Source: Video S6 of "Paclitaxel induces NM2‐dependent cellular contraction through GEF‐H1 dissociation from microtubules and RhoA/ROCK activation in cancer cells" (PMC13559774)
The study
The authors treat cultured cancer cells with paclitaxel (PTXL, a microtubule-stabilising drug) and other microtubule-targeting drugs, and study how microtubules, the Rho activator GEF-H1 and actomyosin contractility are linked.

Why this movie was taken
It tests whether lysine 40 of α-tubulin, its major acetylation site, matters for how GEF-H1 behaves after paclitaxel. Live U2OS human osteosarcoma cells on fibronectin co-express mCherry-α-tubulin K40R (magenta; cannot be acetylated at this site) and GFP-GEF-H1 (green); overlap looks white. Single panel, TIRF microscopy, so only a thin layer near the coverslip is seen. 100 nM PTXL is added at time 0; the label "PTXL" is in the last frame but not the first. The methods give one image every 30 s; no clock or scale bar is seen in the two frames checked. Companion movies show vehicle and tubacin. Unsure: the file's caption says K40R, but the file number and length could also fit the matching wild-type tubulin movie.

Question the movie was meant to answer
Does the distribution of GEF-H1 relative to K40R microtubules change after paclitaxel, and if so how fast and how far?

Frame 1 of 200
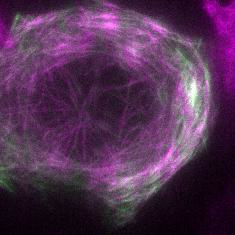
This U2OS cell's microtubules hold GEF-H1, an activator of RhoA. From other work, bound GEF-H1 is largely inactive, and when microtubules depolymerise it is released, loading RhoA with GTP and driving myosin II contractility. Paclitaxel instead binds β-tubulin inside the lumen and stabilises the polymer, which usually leads to K40 acetylation on the luminal face of α-tubulin. If that mark governs GEF-H1's grip on the lattice, microtubules carrying K40R tubulin should respond differently to the drug. If taxanes instead loosen GEF-H1 by expanding the lattice, independently of such marks, as reported in U2OS cells at a much higher dose (PMC13751295), K40R should make little difference. Endogenous tubulin probably co-assembles, so K40 acetylation may be reduced rather than absent.

Before the drug label appears, the cell is spread, and its microtubules curve in dense bundles along the margin, with a sparser array beneath the cell centre, where some filaments converge on a possible organising centre. The sparse centre may partly reflect microtubules lying above the TIRF layer. GEF-H1 already follows many peripheral bundles, most strongly in one patch at the margin, and more thinly but clearly decorates the central filaments. A few edges and pointed corners are GEF-H1-rich but tubulin-poor, suggesting a pool off microtubules, perhaps on cortical actin or adhesions. So binding is uneven but substantial at baseline, and overlap alone cannot report GEF-H1 activity.

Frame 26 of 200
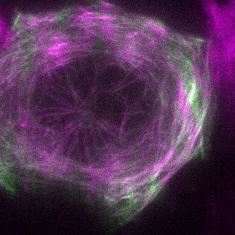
The cell is still remodelling its microtubules and margin, apparently before treatment: about 12.5 minutes have passed at 30 s per image and no PTXL label has appeared, so this is best read as baseline. Central microtubules keep changing position and length around the same convergence point, as expected of a dynamic array the drug has not yet stabilised, although some may simply move in or out of the TIRF layer.

GEF-H1 and tubulin gradually separate at the brightest marginal patch. Their overlap shrinks, a tubulin-rich bundle consolidates on its inner side, and GEF-H1 stays in a band beside it with little tubulin. Probably microtubules slid or were lost there while GEF-H1 remained on another structure, perhaps actin. The nearby rounded edge becomes angular as a corner extends and GEF-H1-rich points sharpen, which suggests local protrusion and tension between adhesions. Elsewhere GEF-H1 still follows many bundles, so there is no cell-wide release, and any drug effect must exceed this drift.

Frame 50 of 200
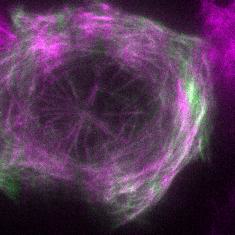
The cell keeps its baseline organisation for about another 12 minutes, with no PTXL label yet. The possible organising centre now looks more convincing: central microtubules resolve into a clearer aster, and a thicker segment beside its hub appears and persists. Growth, bundling or closer approach to the coverslip could all explain this, so it is not evidence of drug stabilisation. GEF-H1 decorates these spokes as distinctly above their surroundings as tubulin does, although less of it lies here than along the margin. Across the cell, the GEF-H1 level and its contrast along filaments stay nearly flat, which makes this a steady reference for the drug.

At the margin, the tubulin-rich bundle and the GEF-H1-rich band beside it stay side by side, so their separation is a lasting local arrangement rather than a spreading release. Further along this side, microtubules gather gradually into denser parallel tracks, many still bearing GEF-H1. The GEF-H1-rich, tubulin-poor area at the nearby corner shrinks as overlap there increases. The adjoining edge bows slightly inward between its corners, which suggests cortical tension between adhesions, but neither actomyosin nor RhoA activity is reported here.

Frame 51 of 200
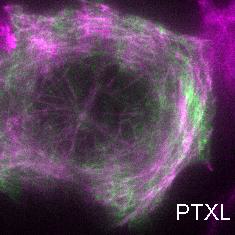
Paclitaxel is now in the medium, ending about 25 minutes of baseline, and GEF-H1 near the coverslip steps up by nearly a fifth across the cell while tubulin rises only a few per cent. The extra GEF-H1 is diffuse: its contrast along filaments drops, yet the microtubules themselves stay almost as sharp, so simple defocus is a poor explanation. A partial, rapid loosening of GEF-H1 from microtubules would fit, and in U2OS cells 10 µM paclitaxel frees GEF-H1 within a minute (PMC13751295). GEF-H1 still follows the aster and much of the marginal array, so any release is incomplete.

The size of the microtubule shift matches some 12 minutes of baseline remodelling, so imaging probably paused while drug was added, and times into drug are minimum values. A change in cell height during that pause cannot be excluded.

At the side margin, the GEF-H1-rich band beside the tubulin bundle now runs more continuously to the corner. That extends a separation already present at baseline, so it cannot be credited to paclitaxel alone. A thin tubulin-positive process projects just beyond that corner, perhaps a fine protrusion or retraction fibre.

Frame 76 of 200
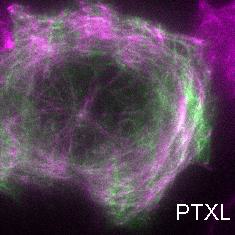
About 12 minutes into paclitaxel, the cell keeps gaining diffuse GEF-H1 slowly and broadly after the step at drug addition. The GEF-H1 level near the coverslip rises several per cent more while tubulin barely changes, and GEF-H1 stands out a little less along filaments that stay equally sharp. So there is no second burst of release and no wholesale move onto microtubules, but GEF-H1 continues to shift toward a pool that does not trace them.

At the side margin, the inner microtubule bundle holds its place while the GEF-H1-rich, tubulin-poor band beside it broadens toward the corner. The outer microtubules thin into a shorter remnant. This continues the separation seen before treatment, so paclitaxel may be adding to it but cannot be credited alone. GEF-H1 there probably sits on cortical actin or adhesions, though neither is labelled.

At the lower corner, microtubule tracks that reached the tip become shorter or less distinct while GEF-H1 hardly changes, so loss of microtubules makes the tip GEF-H1-rich. The aster keeps its hub and thick segment, but its finer spokes fade. Paclitaxel can favour microtubules detached from the centrosome, yet lifting out of the TIRF layer would look the same.

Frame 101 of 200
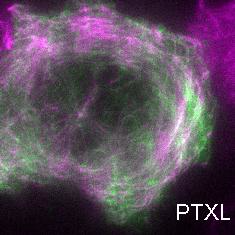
About 25 minutes into paclitaxel, the whole cell has taken on more GEF-H1 near the coverslip: over these 12 minutes the signal rises by about a tenth, while tubulin gains only a few per cent. GEF-H1 loses more of its contrast along filaments and the microtubules stay sharp, so the added protein is mostly diffuse. This is gradual redistribution with no single release or recruitment step.

At the side margin the solid GEF-H1 band resolves into strands, some overlapping with tubulin, and the inner bundle carries more GEF-H1 along its lower part. In the outermost strip, however, tubulin keeps thinning to sparse, short, curved filaments while GEF-H1 holds, so the separation there continues. Drug-stabilised microtubules may be failing to keep the edge supplied with straight tracks.

At the lower corner, tubulin fades further and GEF-H1 becomes more diffuse, again with more microtubule loss than GEF-H1 gain at the tip. The lower margin on the opposite side gains GEF-H1 clearly, by nearly a third. The aster keeps its hub and thick segment but loses more spokes, consistent with paclitaxel weakening centrosomal arrays, or with lifting out of the TIRF layer. The cell shows no overall contraction.

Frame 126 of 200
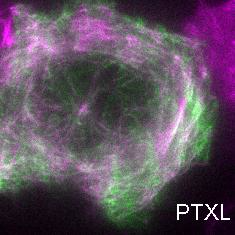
About 37 minutes into paclitaxel, the cell's microtubules are withdrawing from its edges while GEF-H1 stays behind. In the outer rim the GEF-H1 signal barely changes as tubulin falls, at the side strip, at the lower corner and now along the upper margin, so the edge becomes GEF-H1-rich largely by losing microtubules. At the body of the lower corner GEF-H1 also rises as a finely fibrous patch. It probably lies on cortical actin or adhesions, neither of which is labelled.

At the same time tubulin builds up further in, as an arc on the side opposite the long bundle. Stable microtubules may be bundling around the cell centre as dynamic ones that reached the edge are lost. GEF-H1 also increases there and, beneath repeated swings, at the opposite lower margin. GEF-H1's contrast along filaments holds roughly level in this interval, so its shift to a diffuse pool pauses.

Centrally, the hub condenses into a compact tubulin-rich focus as its thick segment fades, and thin spokes reappear around it. So the aster has not simply been dismantled; changing height within the TIRF layer is at least as likely. The cell outline shows no overall contraction.

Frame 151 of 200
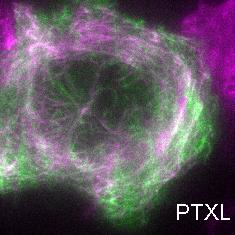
About 50 minutes into paclitaxel, the cell keeps accumulating GEF-H1 near the coverslip, by roughly another tenth, without a late burst of release or a return to microtubules. The largest gain is along the lower margin opposite the side bundle, where diffuse GEF-H1 resolves into tapered streaks running inward from the edge, with more tubulin-rich zones between them. This pattern emerges over several minutes and persists. GEF-H1 may be gathering along contractile actin or adhesions, though microtubule rearrangement could also create the streaks. Along the upper margin, GEF-H1 forms tufts at the very edge where few microtubules remain.

Tubulin goes on building up in the arc around the cell centre. At the side margin, the long bundle holds its place beside the GEF-H1-rich strip, whose few microtubules are thin and curved. The strip becomes more fibrous, bulges slightly outward, and its sharp corner softens. Adhesion or tension may have relaxed there; at least, GEF-H1 enrichment is not accompanied by local retraction of the strip.

Centrally, the compact hub dims and narrows while a long filament through it becomes clearer. GEF-H1-bearing filaments nearby brighten only together with the haze around them, so this is not evidence of new binding.

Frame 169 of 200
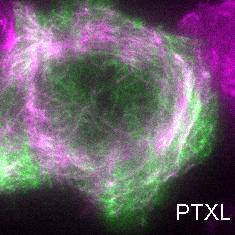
About 59 minutes into paclitaxel, the cell's microtubules gather into a stronger ring around its centre. On the side opposite the long bundle, tubulin forms a more continuous arc that brightens by about a quarter, mostly in the last two minutes, while GEF-H1 there stays level. So tubulin is being added to this layer rather than GEF-H1 leaving it, by bundling or by microtubules settling toward the coverslip. Because tubulin brightens in much of the cell at the same time, a height change probably contributes.

GEF-H1 fills a broader patch toward the lower margin on this side, rising by about a fifth. The inward streaks that might have marked contractile actin or adhesions largely merge into it, which weakens that reading.

Along the long bundle, by contrast, outer strands sharpen and carry both GEF-H1 and tubulin, so some microtubules there retain or regain GEF-H1 despite the drug. The outermost strip stays GEF-H1-rich, with only sparse, curved microtubules.

The central hub fades and GEF-H1-bearing filaments blur into diffuse signal. This could mean disassembly and release, but lifting or defocus fits equally well. The outline still shows no overall contraction.

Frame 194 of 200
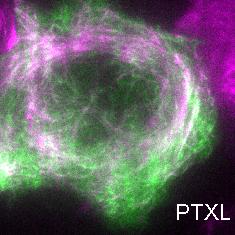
About 71 minutes into paclitaxel, the cell holds GEF-H1 in a growing diffuse pool and a smaller share that still follows microtubules. GEF-H1 stands out less along filaments than at any earlier stage, yet the microtubules are as sharp as before, so this long trend is not simple loss of focus.

Faster swings ride on top of it. The tubulin-rich arc opposite the long bundle weakens, recovers and weakens again, and tubulin in most other parts of the cell rises and falls in step, which points to small height or imaging changes rather than local assembly. GEF-H1 has its own brief peaks, not in step with tubulin, and one at the end spreads inward from the lower corner. A swing of a minute or two should therefore not be read as release and rebinding.

The long bundle's outer strands still carry GEF-H1 and tubulin, and the strip beyond them stays GEF-H1-rich. Filaments crossing the central hub sharpen, blur and reappear, so the array there has not simply disassembled. The outline has changed little, so any GEF-H1 activation has not produced an overall contraction.

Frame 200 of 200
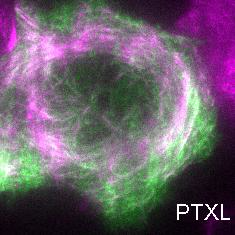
About 74 minutes into paclitaxel, the cell ends with much of its GEF-H1 diffuse or at tubulin-poor edges and the rest still on microtubules. Over the last three minutes GEF-H1 dims by several per cent across the cell and tubulin brightens slightly. GEF-H1 recedes most at the lower corner, where a curved microtubule bundle becomes easier to see although tubulin there does not increase, and the arc opposite the long bundle regains tubulin dominance. The swing is as brief and widespread as the earlier ones, so a change in cell height or illumination is at least as likely as local rebinding.

The long bundle, its GEF-H1-bearing outer strands and the filaments crossing the hub persist. Set against the cell just before the drug, GEF-H1 near the coverslip is up by about 80 per cent and tubulin by about a quarter, and microtubules have thinned at the edges and gathered around the centre. GEF-H1 on filaments has not vanished; it is increasingly outweighed by diffuse protein. The cell shows no overall contraction, so the redistribution is broad and gradual but only partial.

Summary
GEF-H1 activates RhoA and, from other work, is held largely inactive on microtubules. Release lets it drive myosin contractility. During about 25 minutes of baseline (frames 1–50), this U2OS cell carried GEF-H1 along marginal microtubules and, more thinly, along a central aster. Its level stayed nearly flat, with one local separation from tubulin at a side margin. At drug addition (frame 51) GEF-H1 near the coverslip stepped up by nearly a fifth and lost contrast along filaments, while tubulin hardly changed.

GEF-H1 then rose gradually across the cell, ending about 80 per cent above its pre-drug level, against about a quarter for tubulin. Microtubules thinned at the edges and gathered into a ring around the centre (clear by frames 126–169), leaving GEF-H1-rich rims. Fast swings late on were mostly cell-wide and probably reflect height or imaging. Some bundles kept GEF-H1, and the cell stayed spread without overall contraction.

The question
Yes, in part. GEF-H1's contrast along filaments matched tubulin's before the drug, fell to about 0.84 of it at addition, 0.7 by 25 minutes (frame 101) and 0.6 at the end, while microtubules stayed sharp. The change therefore begins at addition, continues for over an hour and is incomplete. The amount on filaments changed little; diffuse GEF-H1 was added, so the movie does not prove that it came off these microtubules. At the edges, loss of microtubules explains much of the separation.

The K40R vehicle cell kept this contrast ratio and its GEF-H1-to-tubulin balance steady, which supports a drug effect. The wild-type paclitaxel cell also lost relative GEF-H1 contrast, to about 0.8. K40R tubulin thus does not visibly prevent the response, in line with work finding that 10 µM paclitaxel frees GEF-H1 within a minute, independently of tubulin modifications (PMC13751295). One cell per condition, a probable imaging pause at addition and co-assembled endogenous tubulin limit this.

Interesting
1. Neighbouring bundles differ: inner microtubules stay tubulin-rich while outer strands keep GEF-H1 (frames 101–200). Lattice expansion, age or competing microtubule-associated proteins might set binding. I am fairly sure of the pattern, unsure of the cause. FRAP of GEF-H1 on each bundle, and comparison with discodermolide, which stabilises microtubules without expanding them (PMC13751295), would test this.

2. Diffuse GEF-H1 rises without overall contraction. It may be inactive, or balanced by adhesion. The rise is well supported; its source is not, since release higher in the cell or a closer membrane could both feed the TIRF layer. Paired TIRF and volumetric imaging with actin, paxillin and a RhoA biosensor, plus traction force measurement, would test this.

3. Microtubules leave the edges, where the side strip keeps only short, curved ones, and gather around the centre. Paclitaxel may favour non-centrosomal bundles over tracks that reach the cortex. Confidence is moderate for the inward shift and low for loss of the aster, whose hub reappears late. Volumetric imaging with labelled centrosomes and EB1, with and without drug, would separate these.

